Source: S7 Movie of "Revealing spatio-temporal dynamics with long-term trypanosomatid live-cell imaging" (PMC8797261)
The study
The authors confine living, swimming Trypanosoma brucei (procyclic, insect-stage form) in small volumes of medium inside cast agarose microwells, so that single cells can be filmed for up to 24 h without being immobilised, and use this to study cell division.

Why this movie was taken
It follows a cell depleted by RNAi of TOEFAZ1 (also called CIF1), a protein at the tip of the new flagellum attachment zone that marks where the cleavage furrow normally starts. RNAi was induced for 16 h before plating. The well is 50×50×5 µm; its outline is visible. Imaging is differential interference contrast (DIC) only, single panel, with no fluorescent marker. 40×/1.3 NA oil lens, 30 ms exposures, one image every 5 min; the movie legend says 20 h, the figure legend 24 h, and the file has 274 frames. No clock is printed. Scale bar 10 µm.

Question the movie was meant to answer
What happens over time to the shape of a cell depleted of TOEFAZ1, does it form a furrow and from which end, and does it divide?

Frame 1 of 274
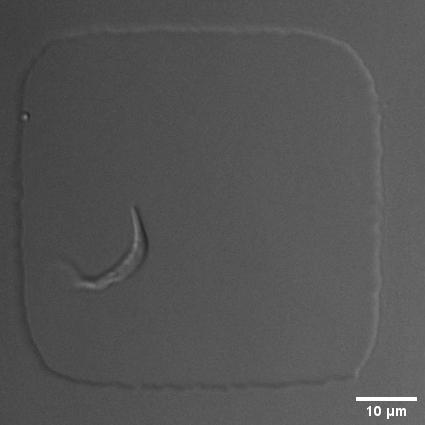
This is a single procyclic *Trypanosoma brucei* cell, whose elongated form is held by a corset of microtubules beneath the plasma membrane. Its flagellum emerges near the posterior end, runs along the body attached by the flagellum attachment zone (FAZ), and pulls the cell forward, anterior tip first. Before dividing, a normal cell builds a second flagellum and FAZ alongside the old ones and duplicates its kinetoplast and nucleus. A furrow then starts near the anterior tip of the new FAZ and cuts lengthwise toward the posterior. TOEFAZ1 sits at that FAZ tip, so its depletion tests whether a cell that has lost its usual start site can still furrow, perhaps from the other end, and separate.

After 16 h of induction, the cell still has an essentially normal trypomastigote shape: one slender, curved body about 20 µm long, with no visible cleft. The blurred, fainter extension at one end is probably the beating free flagellum, making that end anterior and the sharper, tapered end posterior. That end shows two faint profiles, which could be a body tip and a flagellum, one flagellum smeared by motion, or two flagella. DIC alone cannot settle its cell-cycle stage or how much TOEFAZ1 remains.

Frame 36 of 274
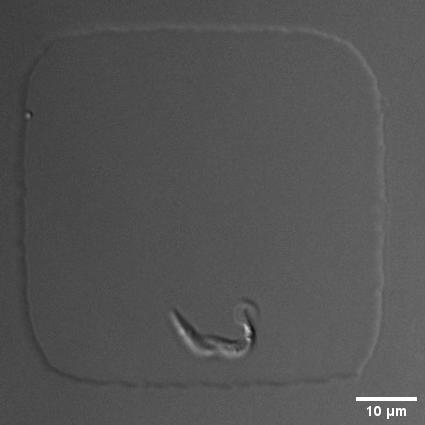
Over nearly 3 h (35 intervals of 5 min), the cell stays motile and undivided. It turns up in different parts of the well and bends from a shallow arc to a tight hook, so its flagellum still generates force and the microtubule corset still flexes. Loss of TOEFAZ1 has not visibly stopped swimming.

The body remains a single continuous trypomastigote of roughly 20–25 µm, perhaps slightly broader in its middle, but bending and rotation make growth hard to judge. The lengthwise ridge now visible along the bent body could be the attached flagellum and FAZ, a second flagellum being assembled, or a fold; no gap separates two bodies, so it is not evidence of a furrow. The thin loop at one end is the free anterior flagellum: the same thin, wavy strand lies opposite the stiff, tapered posterior in most poses of this interval, so polarity is settled. Refractile granules change position along the body and do not mark either end.

The cell may simply not have reached cytokinesis, so this delay cannot yet be attributed to the depletion.

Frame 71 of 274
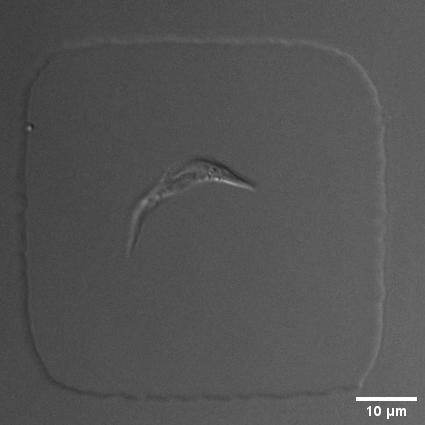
The cell is probably still growing through its cell cycle without starting cytokinesis. Its body is now clearly broad in the middle, about 3–4 µm, and tapers to both ends. Measured along the curve, cell plus flagellum is roughly 30 µm, against about 25 µm before, although a flatter pose exaggerates the difference. Procyclic cells normally lengthen and widen as they extend the microtubule corset and assemble a new flagellum and FAZ, so this fits ordinary pre-division growth. The lengthwise ridges could include a second flagellum, but DIC cannot confirm it.

The cell keeps swimming and bending throughout. A thin, wavy free flagellum again marks the anterior, opposite a stiff, pointed posterior.

No cleft opens from either end by nearly 6 h. Procyclic cycles commonly last about 9 h or more, so this is not yet evidence of a block.

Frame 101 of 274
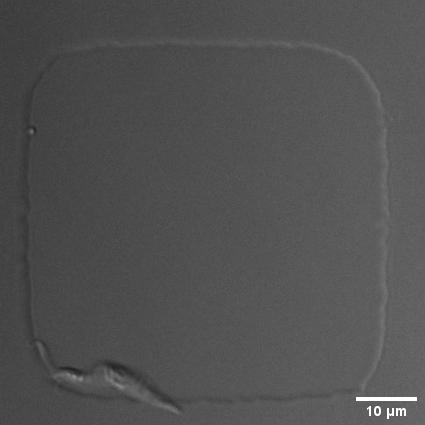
The cell is probably still in pre-division growth, with no convincing sign of cytokinesis by about 8 h 20 min. It remains one continuous body with a stiff, pointed posterior, and no second posterior tip or lengthwise cleft has separated from it. It changes position and curvature between sampled frames, and a single long, wavy free flagellum shows repeatedly at the anterior, so its motility persists. A second, shorter flagellum could lie attached along the body without DIC resolving it.

At the end of the interval, the body looks thicker, perhaps 4–5 µm, with a dip between a smaller anterior bulge and a larger middle one. This is probably bending and compression: the cell is wedged in a corner, its flagellum folded along one wall and its posterior reaching past the well's outline. The more slender profiles just before argue against sudden swelling, and a dip across one flank is not a furrow, which would run lengthwise from an end. The elapsed time approaches a typical cycle length, but the cell's starting stage is unknown, so a block still cannot be inferred.

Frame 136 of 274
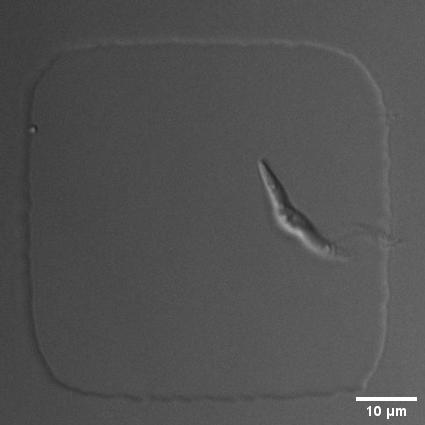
The cell is still one undivided trypomastigote at about 11 h 15 min, with no lengthwise cleft from either end. That is not yet clearly late. Procyclic cycles often last about 9–12 h, and growth in a confining well may be slower; a well of control cells filmed by the same method shows daughters taking about 13 h to divide again. The absence of cytokinesis therefore says little so far about TOEFAZ1 loss.

The body tapers to a single stiff posterior point. Its apparent width swings between about 3 and 5 µm from pose to pose, with broad views recurring well away from any wall, so the thick profile in the corner was not only a bend. The cell is probably flattened and shows its face or its edge as it rolls. Its overall size has hardly changed over the last few hours. A slight mid-body bulge and kink remain, perhaps where the nuclei lie, but bending could produce the same shape.

The flagellum still propels the cell around the well. Two thin profiles extend from the anterior now and in several earlier poses of this interval. They could be an old and a new flagellum, an anterior body tip beside one flagellum, or one beating flagellum blurred between its two extremes; other poses show only one clearly, so duplication remains unproven.

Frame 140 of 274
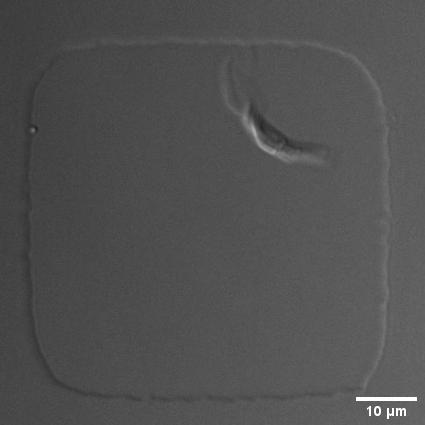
The cell remains undivided at about 11 h 35 min and keeps swimming, turning over between successive 5 min frames. Those turns show that its body is probably flattened: the middle is about 4–5 µm across in some poses but only about 3 µm a few minutes later, too fast for growth and shrinkage. The slender poses are probably edge-on views of a widened cell.

In one broad pose, lengthwise ridges run through the front half, with a thin flagellum beside a faint, out-of-focus lobe at the anterior. This could be a second flagellum and FAZ, or a fold that normally precedes furrowing, but the lines do not open into a gap and are not resolved in the next frame. The paired profiles now ahead of the anterior end could be two flagella or one blurred by its beat. The posterior is a single extension, blurred because it tilts out of focus. A furrow from either end is still not shown.

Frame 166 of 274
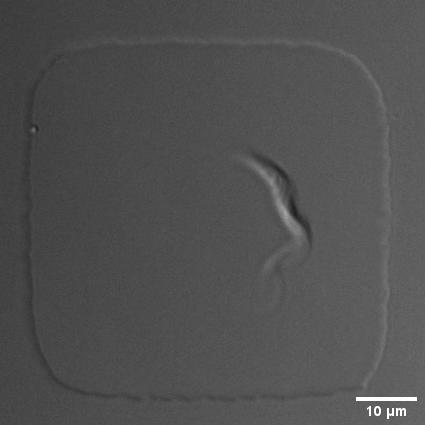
The cell has still not divided at about 13 h 45 min. That is beyond a common procyclic cycle, so a cytokinesis delay is now plausible, although its starting stage and growth rate in the well remain unknown. Growth has resumed: the cell's outline covers a larger area than before, and in a flat, focused pose at about 12 h 40 min the body was about 4 µm wide, and cell plus flagellum measured roughly 35 µm along the curve, against about 30 µm earlier.

From about 12 h to 12 h 25 min, the cell stayed in one place with its posterior tip pressed past the well's outline and its flagellum bent against the wall, then swam off. Two thin strands led from its anterior in most of these poses. In the flat pose soon afterwards, parallel lengthwise lines ran through the body into the narrowing anterior, and at about 13 h a pointed tip and a wavy strand diverged there, as two thin strands do again now. The recurring fork could be duplicated flagella, or a body tip and one flagellum pinned at its end and blurred by its beat. The split does not extend down the body, and the posterior stays single, so no furrow is established from either end.

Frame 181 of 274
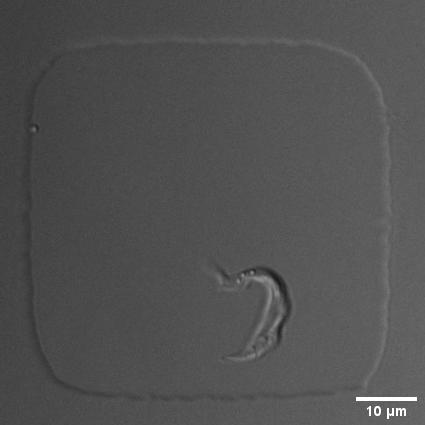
The cell remains undivided at 15 h while it continues to enlarge. The area it covers is still rising, and more of its bulk now lies in the rear half, which is about 4–5 µm across and narrows sharply to a single curved posterior point. The greatest width in these flat poses is little more than in the comparable pose at 12 h 40 min, so the change is mainly in the length and fullness of the body. Continued microtubule corset growth and organelle duplication without cytokinesis would produce this shape, although some of it depends on how the cell lies.

Two lengthwise ridges border a shallow trough through much of the body in two poses about 20 min apart. This could be a division fold, the groove that normally precedes furrowing, or two attached flagella with their FAZs. The trough does not open into a gap. At about 14 h 25 min and 14 h 40 min, a short pointed profile also stands off the flank where the body narrows toward the flagellum; it could be a new flagellum's tip, the front end of a second half, or an overlap made by bending. Granules toward the posterior cannot be identified as nuclei or kinetoplasts by DIC. The anterior still bends sharply and the cell still crosses the well, so the delay does not reflect a general loss of motility.

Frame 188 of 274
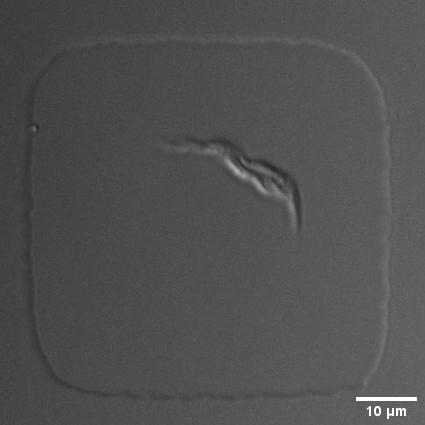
The cell still ends in one posterior point at about 15 h 35 min, but its broad rear half is now visibly dividing into two lengthwise ridges. A trough between them recurs in most of the broad poses since 15 h and is now a sinuous groove within a body about 5 µm wide. This fits a division fold, or the grooves beside two attached flagella, each with its own FAZ. Rolling of the flattened cell would explain why it is less obvious in other poses.

At about 15 h 10 min, one ridge stopped several micrometres short of the posterior tip while the other ran on into it. That is where a second posterior end would be expected: in normal procyclic division the fold stops short of the existing posterior, and a new posterior end for one daughter forms there before any gap appears (PMC4159584). The ridge's end may therefore be a nascent posterior, though an attached structure ending there could look the same.

The posterior tip itself remains single and the anterior is not clearly cleft, so neither end shows a definite furrow. The cell may have prepared for cytokinesis without starting to cut, as might be expected after TOEFAZ1 loss. The flagellum still drives vigorous bending and carries the cell across the well.

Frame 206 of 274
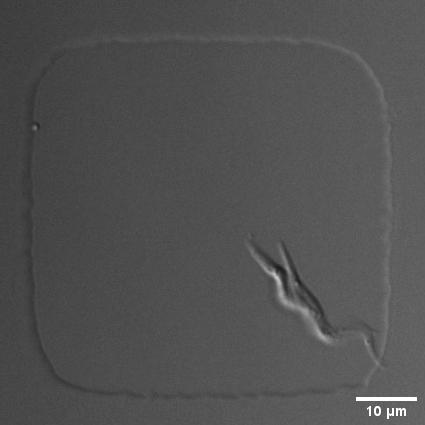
The cell has gained a second posterior end. At about 16 h 55 min two stiff, tapered prongs first cross clearly, and the next two poses, up to now at 17 h 5 min, show them lying apart, about 6–7 µm long. The long, wavy flagellum lies at the far end each time, so these are two posterior tips, and the body is still joined ahead of them. The change was less abrupt than it looks: at about 15 h 45 min one ridge of the folded body already ended several micrometres short of the tip, and at about 16 h 25 min two tips lay side by side, although closed poses, such as that at 16 h 50 min, show one point.

The anterior was altering too. At about 15 h 45 min, 16 h 35 min and 16 h 50 min, one half ended in its own pointed or blunt front beside the part that carries the flagellum. Some separation at the anterior may therefore have come before the prongs, unless this is a new flagellum's tip.

The prongs fit posterior-to-anterior cutting, described as a backup pathway in procyclic cells depleted of CIF1. They also fit another explanation: normal shaping of two posterior ends continues without a furrow, and beating pulls those ends apart (PMC6881465). The movie shows two posterior ends, not which mechanism made them.

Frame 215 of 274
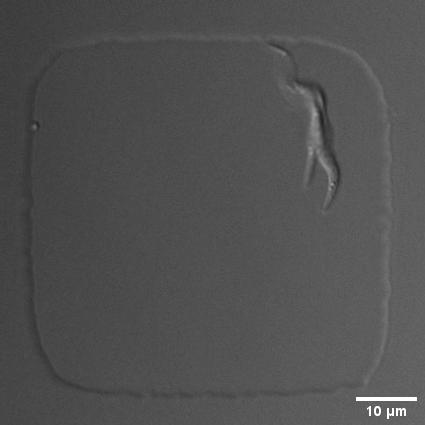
The cell now carries two posterior ends in most poses up to about 17 h 50 min, always opposite the long wavy free flagellum. The two stiff tapered prongs change angle and spacing, close into one apparent point about 30 min and again 5 min before now, and then reopen. Each probably has its own microtubule corset, flexing separately behind the joined body. Because closed prongs look like one tip, the time at which they first formed is uncertain.

The open fork has not clearly deepened: the prongs measure roughly 6–10 µm where they are flat, within the error from tilt and bending. One is longer and thicker, perhaps from unequal partition or tilt. The middle and anterior stay joined, and faint strands beside the anterior could be a second flagellum or beat blur.

Control cells filmed by the same method open a furrow near the anterior and swing into two bodies joined at the posterior within about 10 min. Here the order of ends is reversed and progress is far slower, as an inefficient backup cytokinesis would predict. Growth and splaying of two posterior ends without a true furrow would look similar, so cutting is probable rather than shown.

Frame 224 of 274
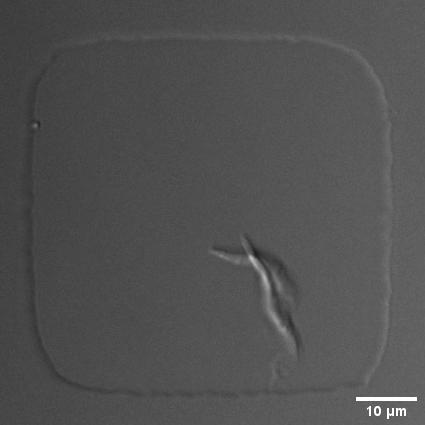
The posterior cleft may have moved farther forward, leaving two daughter-like halves lying side by side or twisted across each other and joined mainly toward the anterior. In a flat pose about 15 min before now, two narrow lobes run alongside each other for roughly 12–15 µm from the posterior, although their tips meet. Now, at about 18 h 35 min, the stiff prongs cross, and ahead of the crossing one half bows away from the other before they converge again near the flagellar end. That exceeds the earlier 6–10 µm prongs, but a deep fold still bridged by membrane could look the same.

Slow posterior-to-anterior cutting would fit a backup cytokinesis without normal TOEFAZ1 function; two growing posterior ends bordering an uncut fold would also fit. Flagellar beating probably helps pull and twist the halves. The cell still swims as one unit. In an earlier pose, at about 18 h, a thin strand arched away from the front of the body and rejoined it farther forward. It could be a second flagellum held at its tip to the first, as the procyclic flagella connector does (PMC6881465), or blur of one flagellum. Neither an anterior furrow nor final separation is shown.

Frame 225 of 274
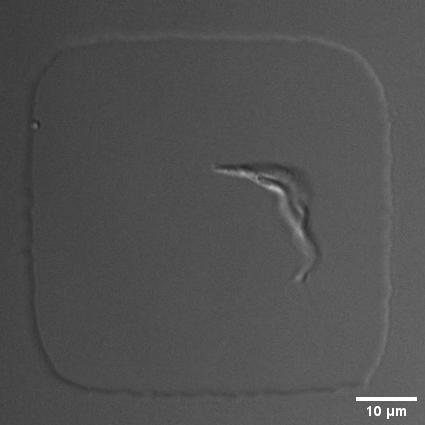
The two posterior halves have swung back together without rejoining, and the cell remains partly divided at about 18 h 40 min. The prongs that crossed 5 min ago now lie along each other and appear as one stiff posterior point. That is too quick and too reversible to be healing of the cleft; each half probably has its own microtubule corset and moves as the cell bends and rolls.

Ahead of this shared point, a narrow slit begins about 7 µm from the tip and runs forward between the halves, fading into a trough that ends near a small step roughly 15 µm from the tip. This agrees with the deeper cleft inferred before, but does not show that it advanced in this interval. The step could be the junction of the halves, an overlap or a flagellum. The bent anterior stays continuous, its free flagellum is not clearly resolved, and neither an anterior furrow nor separation is visible.

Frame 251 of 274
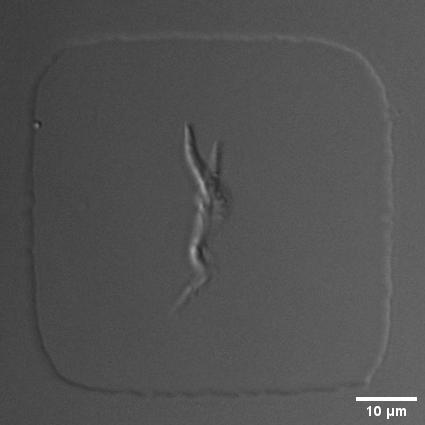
The cell has not separated by about 20 h 50 min, although its two posterior halves are well developed. Their stiff ends repeatedly spread, close and cross over these 130 min, so each half probably bends on its own microtubule corset. About 45 min ago the halves bowed apart behind a shared anterior and crossed near their tips, placing the apparent junction roughly 16 µm from the posterior. Where the prongs lie open and flat the fork is shallower, about 10 µm, and now they diverge for about 12 µm, one half bulging out of focus beside the other. The cell has also kept growing, so longer prongs need not mean deeper cutting.

The front leads into one main wavy flagellum, but it is not always a single strand. At about 19 h 10 min a thin strand arched off the narrow front and rejoined it farther forward, and 5 min ago a thin, separate strand lay alongside the body there. This is probably a second flagellum, standing partly free of the first. It does not show that the two cell bodies have parted at the anterior.

The halves still travel together. Whether the tether is uncut body, a narrow bridge or flagella linked at their tips cannot be seen. The process looks slow or stalled, and no anterior furrow through the body is resolved.

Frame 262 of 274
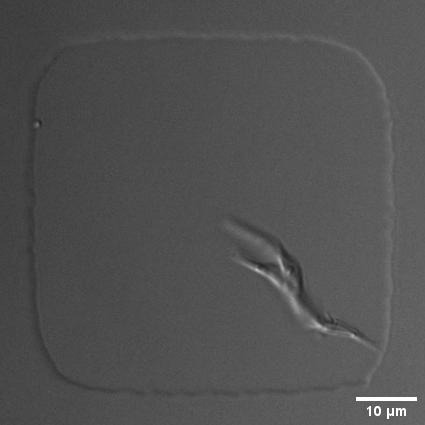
The cell is still held together at about 21 h 45 min, with no clear advance of division over these 55 min. The two stiff posterior ends spread apart 10 min into the interval, later lay together as one apparent point, and have now spread again. They flex reversibly as the cell swims and rolls, but do not come free.

The clearest flat pose, at about 21 h, shows prongs of roughly 9–12 µm meeting a broad, continuous body, and the present fork is similar. Yet at about 21 h 5 min and 21 h 20 min the halves appear to bow apart for several micrometres ahead of a crossing before they meet again. DIC does not separate a true gap from a deep fold there, so the open fork gives a minimum depth and the connection may be broad or narrow. A trough running forward from the fork fits a division fold extending beyond the visible separation.

The anterior again shows more than one profile. At about 20 h 55 min a short arm points back from the narrow front, and at about 21 h 30 min thin strands lie beside it; now two parallel lines run along it and end together. A second flagellum, or the front end of a second half, is likely, but no furrow is seen to run back from it into the body.

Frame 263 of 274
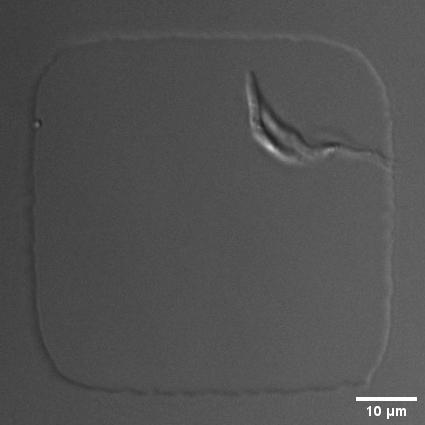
The cell remains partly divided at about 21 h 50 min, and its two posterior halves have folded back together within 5 min. The prongs that were spread apart now lie along each other and end in one apparent stiff point, while the cell has swum to another part of the well. Such a fast closure is bending and rolling of two separately stiffened halves, not healing or further cutting.

Ahead of the shared tip, a dark groove runs between the halves from roughly 6–7 to 14–15 µm along the body, then fades where they merge. The same pattern appeared about three hours ago, so this pose gives no sign of progress. In it, DIC cannot show how much is a true gap and how much an uncut division fold, and it cannot tell a stalled cleft from a slow one.

The joined front narrows into a wavy anterior and flagellum touching the wall. Faint paired lines near its end could be two flagella or the edges of one, so an anterior furrow is still not shown.

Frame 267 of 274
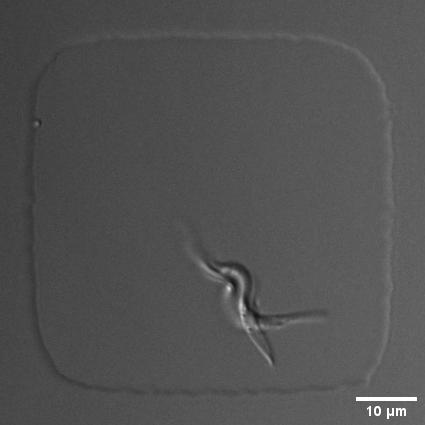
The cell is still held together near its anterior at about 22 h 10 min, but its posterior halves may be free further forward than the fork alone suggests. Over 20 min the cell folded double, straightened with its two stiff posterior ends crossed, closed to one apparent point, and then splayed them almost at right angles. Those swings show flexible coupling between two stiffened halves, not repeated cutting and healing.

The prongs now measure about 8 and 12 µm to where they appear to cross. Ahead of that point one half curves in an S while the other bulges out of focus, and they converge again several micrometres forward. A similar arrangement appeared 10 min ago. If the halves truly cross, their separation must extend past the crossing; overlap still prevents a reliable depth.

Paired lines at the narrow, wavy anterior could be two flagella, or a flagellum beside the body. They show no anterior furrow, and the halves still travel together, so division remains incomplete.

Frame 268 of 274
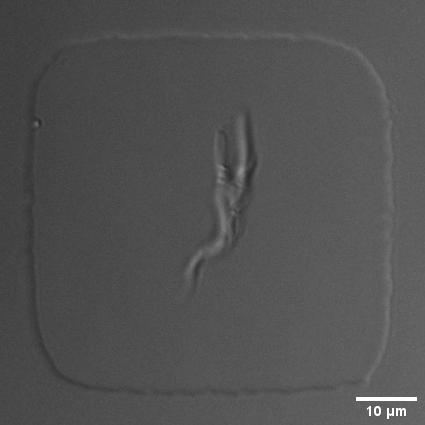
The cell is still partly divided at about 22 h 15 min, and its two posterior halves have swung from nearly right angles to almost parallel in 5 min. This is again flexing of two stiff, separately supported halves as the cell swims and rolls, not new cutting.

The halves no longer appear to cross. One extends about 9 µm and the other about 12 µm behind a fork, where material seems to bridge them. That is close to the prong lengths before the swing, so the earlier crossing may have lain near the true junction, making my argument for a cleft well beyond it less secure.

Ahead of the fork, a ridge and a trough run forward for several micrometres through the still-broad body, fitting an uncut division fold or two bodies pressed together. One flank ends in a shoulder where the cell narrows to a single wavy anterior and flagellum. The shoulder could be a second anterior end, but no gap frees it, so neither an anterior furrow nor separation is shown.

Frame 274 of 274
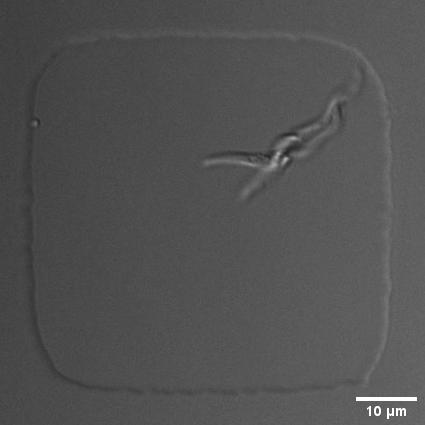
The cell ends the movie at about 22 h 45 min still undivided: two posterior halves swim as one unit, tethered toward the anterior. Over these last 30 min the stiff prongs spread widely, fold alongside each other and finally cross again, one about 11–12 µm long and the other about 8 µm. At about 22 h 30 min the halves lie open and parallel, with a fork about 13 µm deep, the deepest plainly open one so far. Between about 17 and 18 h it was roughly 6–10 µm, so the posterior separation has lengthened slowly, by further cutting, by growth of the two ends, or both.

Ahead of the final crossing, two strands run side by side for roughly 10 µm with a trough or gap between them, then converge where the thin flagellum begins. They look like two bodies twisted round each other, although a deep uncut fold could look similar. At about 22 h 20 min a thin strand also stands off beside the narrow front, probably a second flagellum.

In this TOEFAZ1-depleted cell, then, the body enlarged and folded, and two posterior ends were first plainly apart at about 16 h 55 min. A second front end or flagellum was glimpsed at the anterior, but no furrow was resolved running back from there. Division therefore began late, mainly visible at the posterior, and did not finish within the movie, though flagellar motility persisted.

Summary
A procyclic trypanosome is shaped by a subpellicular microtubule corset and swims with an attached flagellum. It normally divides lengthwise from the anterior, starting near the new FAZ tip where TOEFAZ1 sits. Here, after 16 h of RNAi, one slender cell of about 20 µm (frame 1) stayed motile and undivided. Its outline grew from roughly 70 to 140 µm² over the movie, halo and flagellum included, with most of the rise after about 11 h; flat poses reached about 5 µm wide by 15 h 35 min (frame 188). A lengthwise trough, probably a division fold, recurred from about 15 h, and one ridge then ended short of the posterior tip, like a new posterior end forming (frame 183). Two stiff posterior prongs were first plain at 16 h 55 min (frame 204), opposite the free flagellum. They then repeatedly spread, closed and crossed as the halves flexed. The open fork lengthened from about 6–10 µm between 17 and 18 h to about 13 µm at 22 h 30 min (frame 271); overlap hides how much farther the halves are separate. They were still joined toward the anterior when the movie ended at 22 h 45 min.

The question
The movie answers this partly. The TOEFAZ1-depleted cell changed from a slender trypomastigote into a broad, probably folded cell and then a forked one. The plain separation is at the posterior, opposite the normal start: frames 204–206 show it first, and frames 215, 262 and 271 support it. This fits the posterior-to-anterior backup cytokinesis reported for procyclic CIF1 depletion. A review offers another reading: normal shaping of two posterior ends continues without a furrow, and motility pulls them apart (PMC6881465). DIC cannot decide between them. At the anterior, a second pointed or blunt end (frames 190, 200, 203) and later a thin separate strand (frames 231, 250, 269) were seen, so a short anterior separation or a second flagellum is likely, but no furrow was resolved running back from there. The cell did not divide within the movie. In control wells of the same study, one pair of daughters divided again after about 13 h, and one cell opened an anterior furrow and became a two-bodied wishbone within about 10 min. Slow, incomplete division is therefore abnormal for this setting, but one cell without a knockdown measurement cannot establish cause or frequency.

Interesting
1. A lengthwise trough and what looks like a second posterior end appeared before the prongs separated. In normal procyclic cells, the fold and two nascent posterior ends also precede the gap (PMC4159584), so this shaping may not need normal TOEFAZ1 levels. Confidence is moderate, since attached flagella could look similar. Testing: film a membrane or FAZ marker with tagged TOEFAZ1, then section staged cells by electron microscopy.

2. The posterior halves closed and reopened within minutes, each keeping its shape. Each probably has its own corset, with beating and rolling moving them. I am confident of the reversible movement, less so of its cause. Testing: label tubulin and film at seconds per frame; reduce motility in depleted cells by knocking down a flagellar motor component, and ask whether the prongs still separate. That would also help distinguish cutting from passive splaying of two posterior ends.

3. The halves remained tethered for almost 6 h after the prongs were seen. An uncut body, an anterior cytoplasmic bridge or twisting may hold them, and so may the flagella connector, which in procyclic cells joins the daughter flagella at their tips until the cleft is complete (PMC6881465). Confidence in the tether is high, in its nature low. Testing: photobleach a cytoplasmic reporter in one half to test continuity, and image membrane, FAZ and flagella-connector markers in three dimensions.

